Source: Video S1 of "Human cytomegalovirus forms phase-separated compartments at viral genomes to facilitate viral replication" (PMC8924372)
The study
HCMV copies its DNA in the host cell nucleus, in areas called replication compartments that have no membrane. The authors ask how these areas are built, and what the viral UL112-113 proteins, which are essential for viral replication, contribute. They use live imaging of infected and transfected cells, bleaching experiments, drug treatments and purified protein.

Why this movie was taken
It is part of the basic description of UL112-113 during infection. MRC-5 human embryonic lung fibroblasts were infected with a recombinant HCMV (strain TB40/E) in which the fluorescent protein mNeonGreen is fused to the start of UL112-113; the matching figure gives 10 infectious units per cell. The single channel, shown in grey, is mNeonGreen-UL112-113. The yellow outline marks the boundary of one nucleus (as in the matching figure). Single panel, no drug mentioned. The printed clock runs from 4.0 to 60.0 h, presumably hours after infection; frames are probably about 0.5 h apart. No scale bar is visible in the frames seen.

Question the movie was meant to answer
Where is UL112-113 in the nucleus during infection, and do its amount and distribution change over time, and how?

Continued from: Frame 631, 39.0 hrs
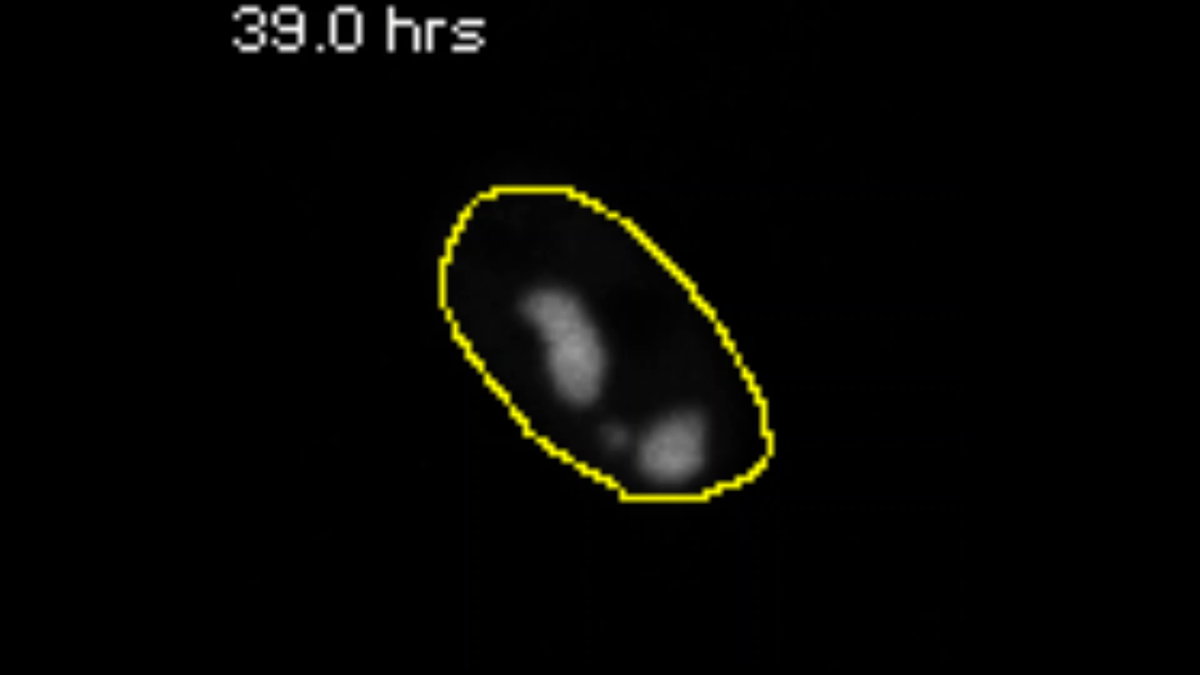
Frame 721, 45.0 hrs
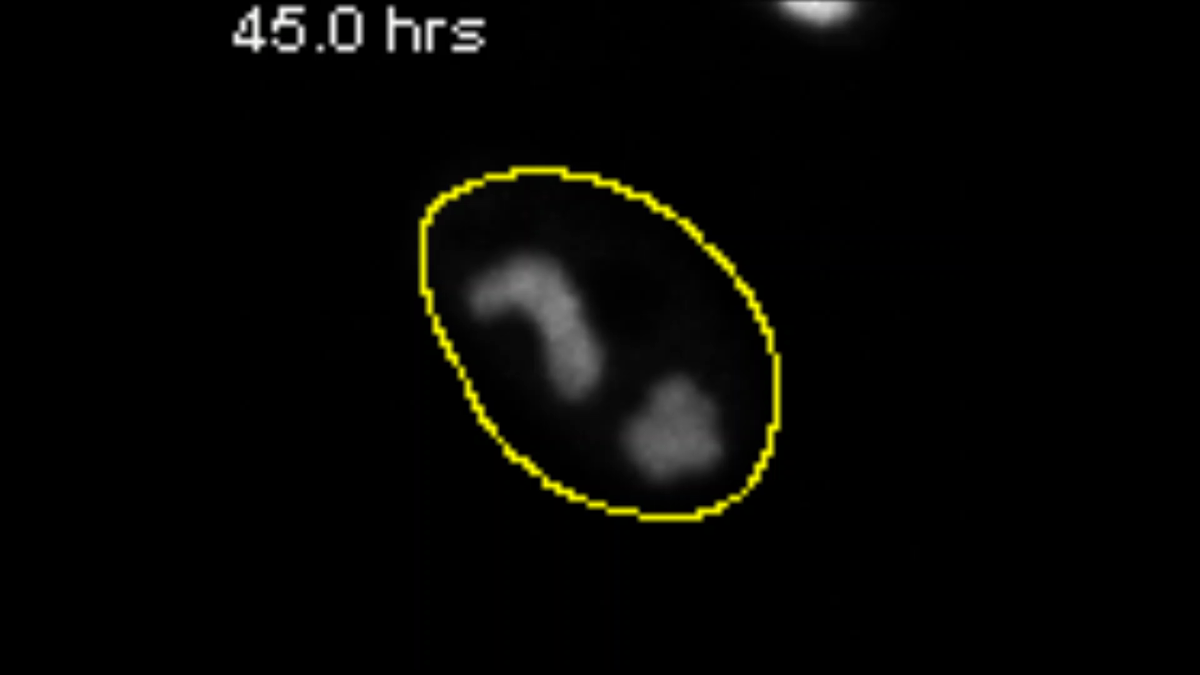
UL112-113 is now concentrated in just two replication-compartment-like bodies, as the second body takes in the last resolved weak focus. The focus becomes a tapered extension by 39.5 h, and the body is compact and nearly round by 41 h, favouring fusion and slow relaxation over chance overlap. The restraint I inferred at 39 h therefore slows rounding without preventing it.

The second body then enlarges and becomes angular by 43–43.5 h and lobed by 44–45 h, with no further visible merger. Renewed irregularity after rounding suggests uneven growth or local resistance, probably from viral DNA synthesis and surrounding chromatin, both unlabelled.

The larger body bends into a hook and lengthens by roughly half along its curve at an almost constant width. Its total signal rises by about 40%, so it extends chiefly by adding protein rather than by redistributing what it had. It thins in brightness only until about 41 h and then holds steady, as if supply now keeps pace with expansion. The second body dims as it widens, though its total also rises, so bleaching is not the main cause. The nucleus broadens and its outline gains about a third in area, in keeping with the enlarged nuclei typical of HCMV infection (PMC3447744), and the diffuse pool thins slightly.

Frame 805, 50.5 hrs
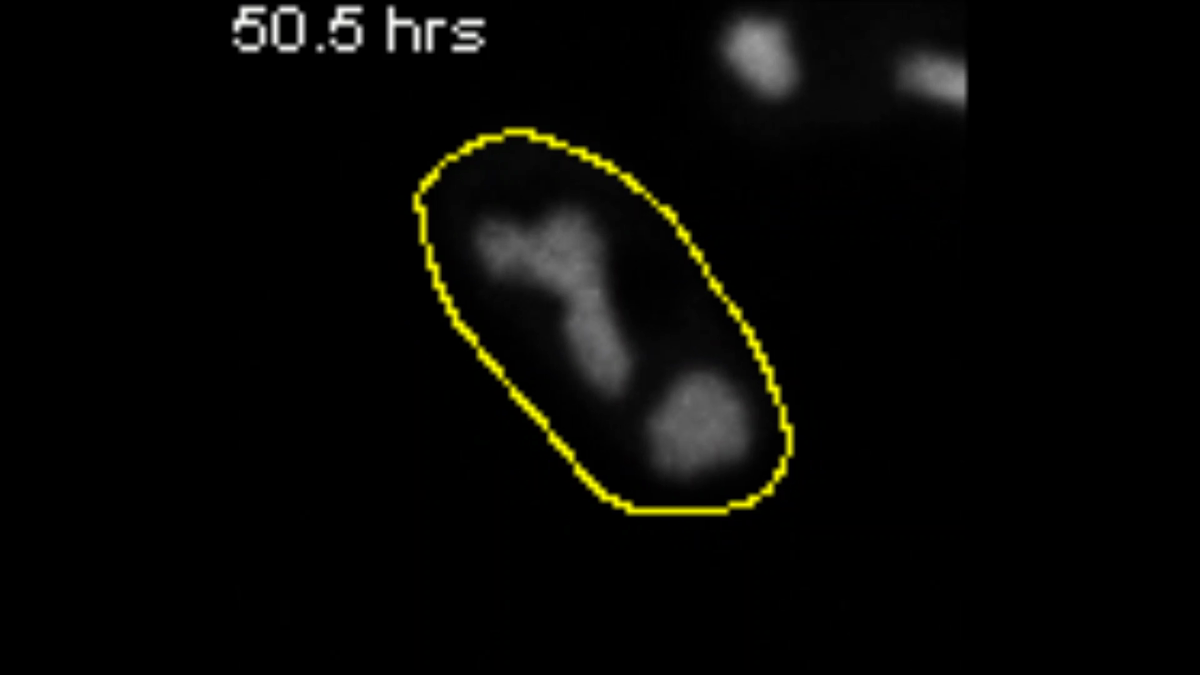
UL112-113 stays confined to two replication-compartment-like bodies, and its build-up in the nucleus levels off. Nuclear signal keeps rising until about 48 h and then stops, while the larger body goes on expanding, gaining more than a third in area over the interval, about as fast as before 45 h. It brightens slightly until 47.5–48 h and dims afterwards, as expected when added protein no longer matches added space. This could reflect slower UL112-113 synthesis or balanced turnover; bleaching could hide some continued supply.

The expansion is local. The hooked body thickens at its bend from about 47.5 h. By 49.5–50.5 h, the bend is a broad shoulder with one blunt arm and one slender arm. The slender arm does not widen, so uniform swelling or focal blur is a poor explanation. Local viral DNA synthesis or easier expansion into nearby chromatin probably drives this, though tilt could contribute.

The second body shifts between lobed and angular outlines, then becomes rounder by 50.5 h with a modest gain in area. As at 41 h, irregularity partly relaxes, suggesting slowly deformable material under changing constraint. The nucleus narrows and lengthens meanwhile, so squeezing may contribute.

The bodies remain separated by a narrow gap for over five hours. Proximity alone therefore does not bring fusion; intervening chromatin or anchored viral DNA may hold them apart. The diffuse pool remains low.

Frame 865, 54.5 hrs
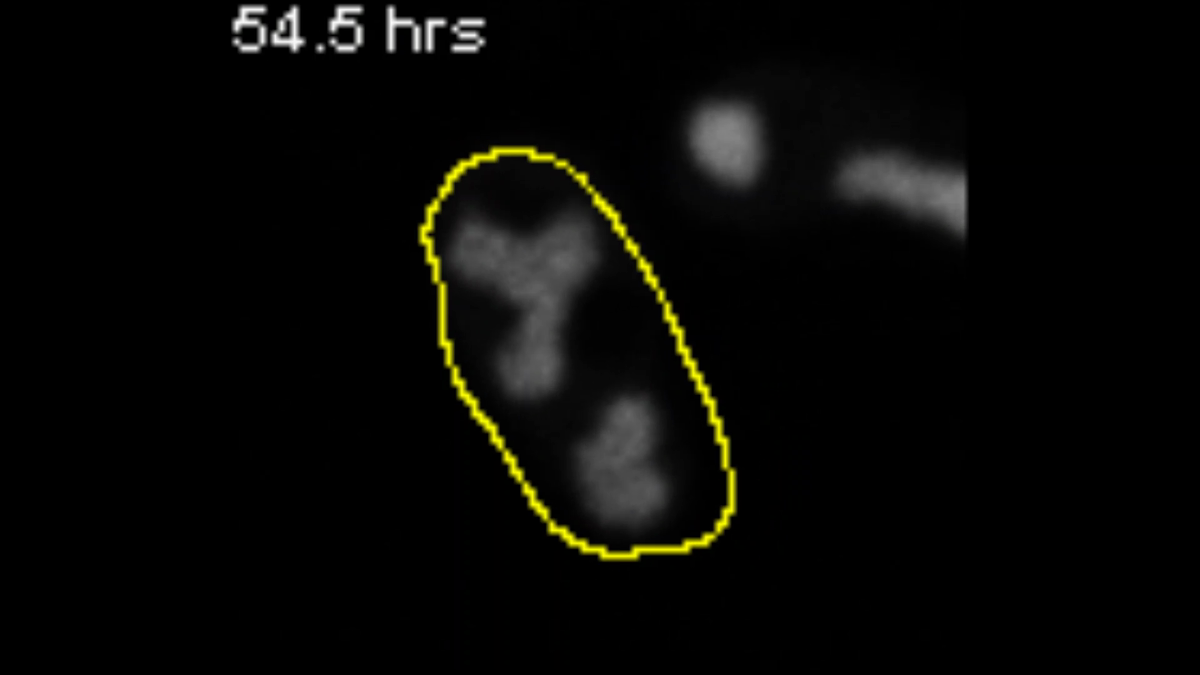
The UL112-113 compartments become more branched and lobed, and they spread without visibly gaining protein. The larger body's area grows by about a fifth and the second's by about a tenth while the total signal of each stays roughly level, so both dim. The same protein is being distributed through a larger, more intricate structure. In the larger body, the shoulder separates into a second arm as a cleft deepens, giving a Y shape by about 53.5 h. From 52.5 h its slender arm develops a swollen tip behind a narrower neck, further evidence against uniform swelling.

The rounding of the second body at 50.5 h was temporary: it tapers by 52.5–53 h, becomes angular, then is clearly notched into two lobes by 54–54.5 h. Surface tension alone would smooth such notches and necks, so host chromatin probably indents the bodies, or viral DNA inside them expands unevenly. The nucleus also turns and narrows, so squeezing or tilt may contribute.

The gap between the bodies widens slightly, and neither body splits or fuses. A neighbouring nucleus holds one compact and one elongated body, showing that compartment shape varies within a nucleus there too. Diffuse protein stays low.

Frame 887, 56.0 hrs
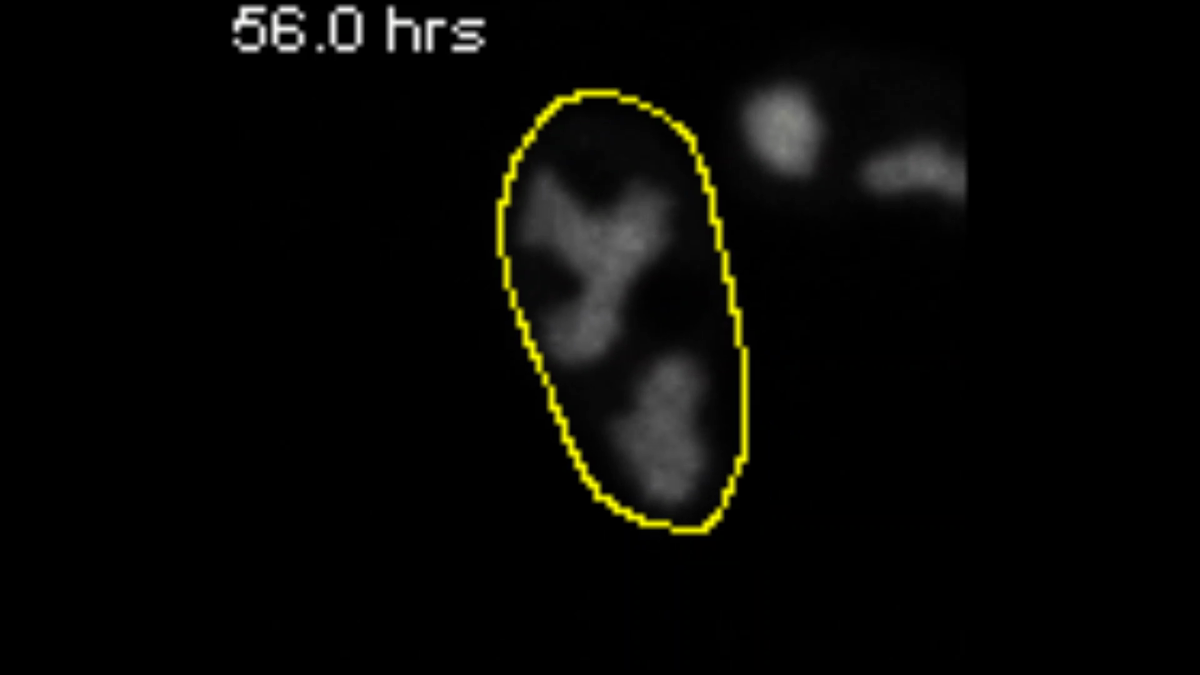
The larger UL112-113 compartment keeps its Y shape but remodels where it approaches the nuclear edge. The upper arm farther from the probable nucleolus flares into a two-cornered end by 55.5 h, its flat face running along the nearby nuclear boundary. The swollen tip of the slender arm also bulges toward that side by 56 h, so the two partly enclose a protein-poor pocket. The compartment is probably spreading against resistant material, such as peripheral chromatin and lamina, with host chromatin in the pocket, though none is labelled. Rotation of the nucleus explains the changed orientation of the compartment but not the new corners; tilt might contribute.

In the second body, the notch facing the probable nucleolus largely smooths out by 56 h while a corner on the opposite side persists. Its two lobes at 54.5 h were therefore not an early split, and its material still deforms over an hour or so. Overall area and brightness change little, the bodies stay apart, and the diffuse pool remains low, so this is still mainly remodelling.

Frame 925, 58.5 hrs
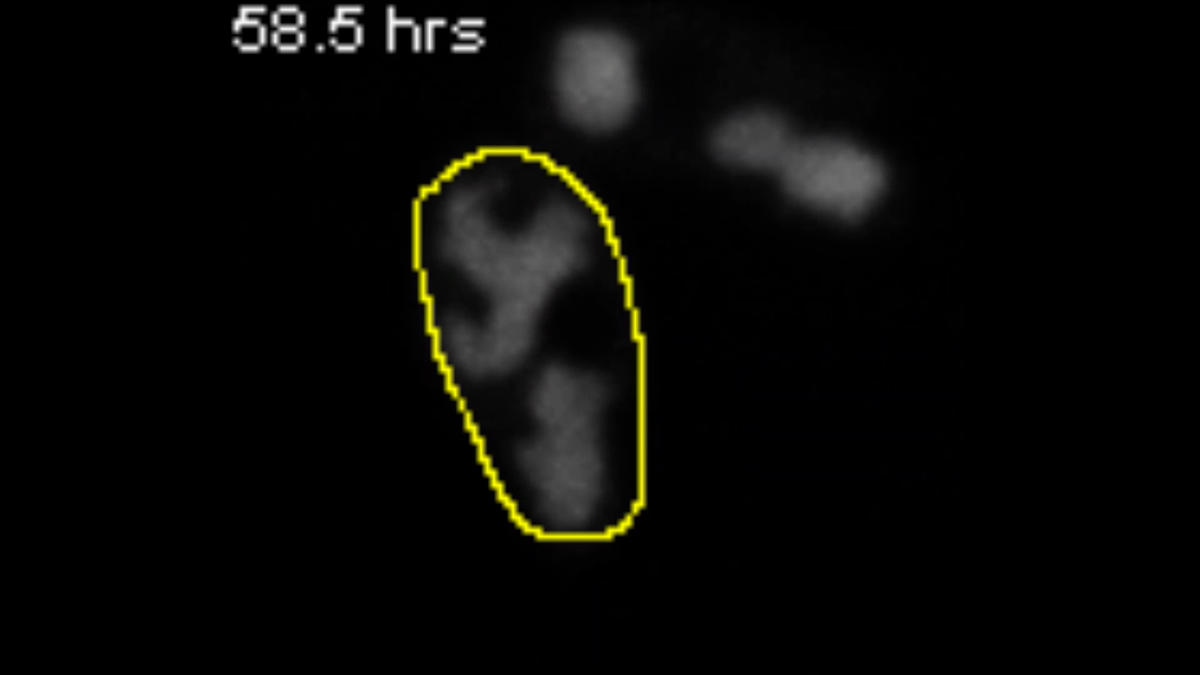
The larger UL112-113 compartment keeps remodelling by curling around protein-poor pockets. Its slender arm hooks upward by 57.5–58 h, wrapping further around the pocket near the nuclear edge. The arm with the two-cornered end loses its flat face, extends toward the nuclear pole, and by 58.5 h bends a thin tip inward around a second pocket between the upper arms. These dark, rounded pockets are probably excluded host chromatin or nucleolar material that the compartment grows around, though neither is labelled.

The second body becomes slightly longer and waisted, and its end facing the probable nucleolus flattens and gains a corner from 57.5 h, so its smoothing at 56 h was again temporary. The gap to the larger body narrows without visible fusion. Overall compartment size changes little, signal declines slightly, and diffuse protein stays low.

The neighbour's elongated body, now fully in view, has two lobes joined by a narrow neck; this could be incomplete fusion, constrained growth or overlap.

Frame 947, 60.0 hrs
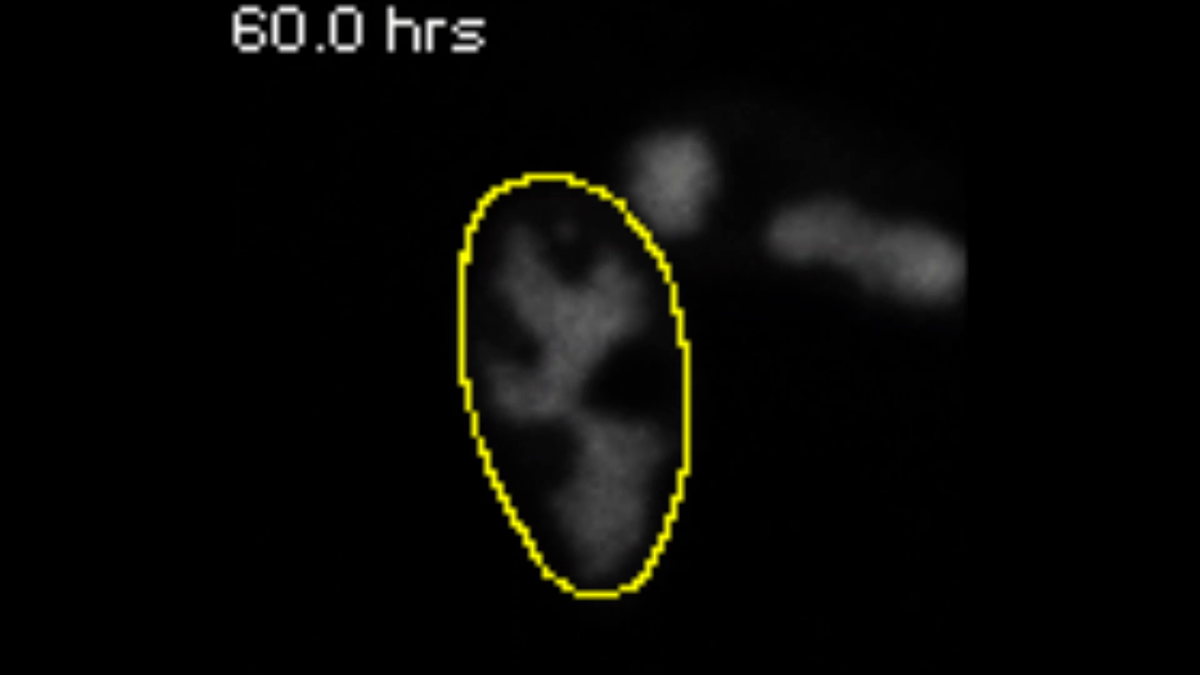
The two large UL112-113 compartments finally make contact, probably beginning to fuse. Their gap closes beside the probable nucleolus: it is still open at 59 h, then bridged by a narrow, dim neck at 59.5 and 60 h. The neck barely widens in half an hour, as expected if viral DNA or chromatin slows mixing, though overlap in depth could look similar. The neighbour's two lobes become a more even rod as their neck fills, which favours slow coalescence there too.

The larger body also seems to shed a small piece. Its curled tip is still continuous at 59 h, has thinned to leave a small focus at its end by 59.5 h, and that focus stands alone near the nuclear pole at 60 h. The sequence favours pinching off, though a small body coming into focus is possible. The pocket between the two arms nearest that pole opens again, so the wrapping described at 58.5 h was partly temporary.

Over the movie, sparse UL112-113 foci thus grew, mostly by accumulation and occasional merging until about 48 h, and then spread at nearly constant total signal into large, irregular compartments. The diffuse pool ends at about half its early strength in a larger nucleus, so the protein has moved from mainly dispersed to mainly concentrated.

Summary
In HCMV infection generally, immediate-early proteins switch on UL112-113, whose products gather at viral genomes and draw in replication proteins such as UL44 (PMC9147375). In this nucleus no focus is resolved at 3 h, and faint foci appear by 3.5–4 h. Nuclear signal rises about fourfold by 7 h, then plateaus with about six foci, which hold only a fifth to a quarter of it. From about 20 h accumulation resumes, mainly in two dominant bodies that grow in proportion and are bright and nearly round by 33 h, when foci hold about two thirds of the signal. Two weak foci persist.

The larger body grows a lobe at 34–34.5 h and elongates by 37.5 h. The second body apparently takes in the weak foci at 38–39 h and 39.5–41 h, rounding only slowly. Nuclear signal climbs until about 48 h and then levels off, but the bodies keep spreading into branched, notched compartments around protein-poor regions, and a dim neck links them by 59.5 h. The nucleus itself enlarges, its outline nearly doubling in area by about 53 h before narrowing. The protein therefore forms a deformable phase, probably constrained or expanded by viral DNA and host chromatin, neither labelled. This timing suits viral DNA synthesis, but the movie does not show it.

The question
Largely answered for this nucleus. Location is clear: UL112-113 is nuclear, enriched in bodies throughout, with a nucleoplasmic pool that holds most of the protein early and a minority later, and little visible cytoplasmic signal. Distribution changes from faint foci (4 h), to two dominant round bodies plus two weak foci (33 h), to an elongated body (37.5 h), then branched compartments (54.5 h) that touch by 60 h. Amount, as summed nuclear signal, rises to about 7 h, is flat or slightly lower to about 19 h, increases roughly fourfold by 48 h and then stays level. These are display values in one view, without bleaching correction or known depth, so the late plateau could hide some further synthesis. One outlined nucleus cannot show how typical this is, and calling the bodies replication compartments needs a viral DNA marker.

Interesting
1. Round bodies become irregular at about 34 h, and later rounding is temporary. In another movie of this study, round bodies at 24 h largely dissolve within about 35 minutes of 1,6-hexanediol, whereas irregular ones at 48 h dim but persist beyond an hour. Other work reports loss of roundness near 30 h and that blocking viral DNA replication prevents most of this maturation (PMC9147375). Viral DNA probably turns a droplet-like body into a resistant compartment. The shape change is certain, the cause in this nucleus inferred. Test: label new DNA and add a viral polymerase inhibitor before or after 34 h, with bleaching recovery measured at each stage.

2. Only two of about six foci become large, yet they keep nearly the same signal ratio from 26 to 33 h, and weak foci persist for over a day, gaining protein rather than ripening away. Genome number or seed size may set each site's share, with anchoring limiting exchange. Moderately sure, since depth could hide foci. Test: tag viral genomes, vary infectious dose and image full volumes.

3. From about 48 h the compartments enlarge and dim while their total signal stays level, so expansion continues without net added UL112-113. Expanding DNA may dilute the protein, although bleaching could mask continued supply. A neighbour's more compact bodies look brighter at 54.5 and 60 h, where expression, infection stage or focus could differ. Spreading is fairly sure, its cause low confidence. Test: quantify protein and DNA per volume with bleaching controls, adding chromatin and nucleolar markers to identify the protein-poor regions.

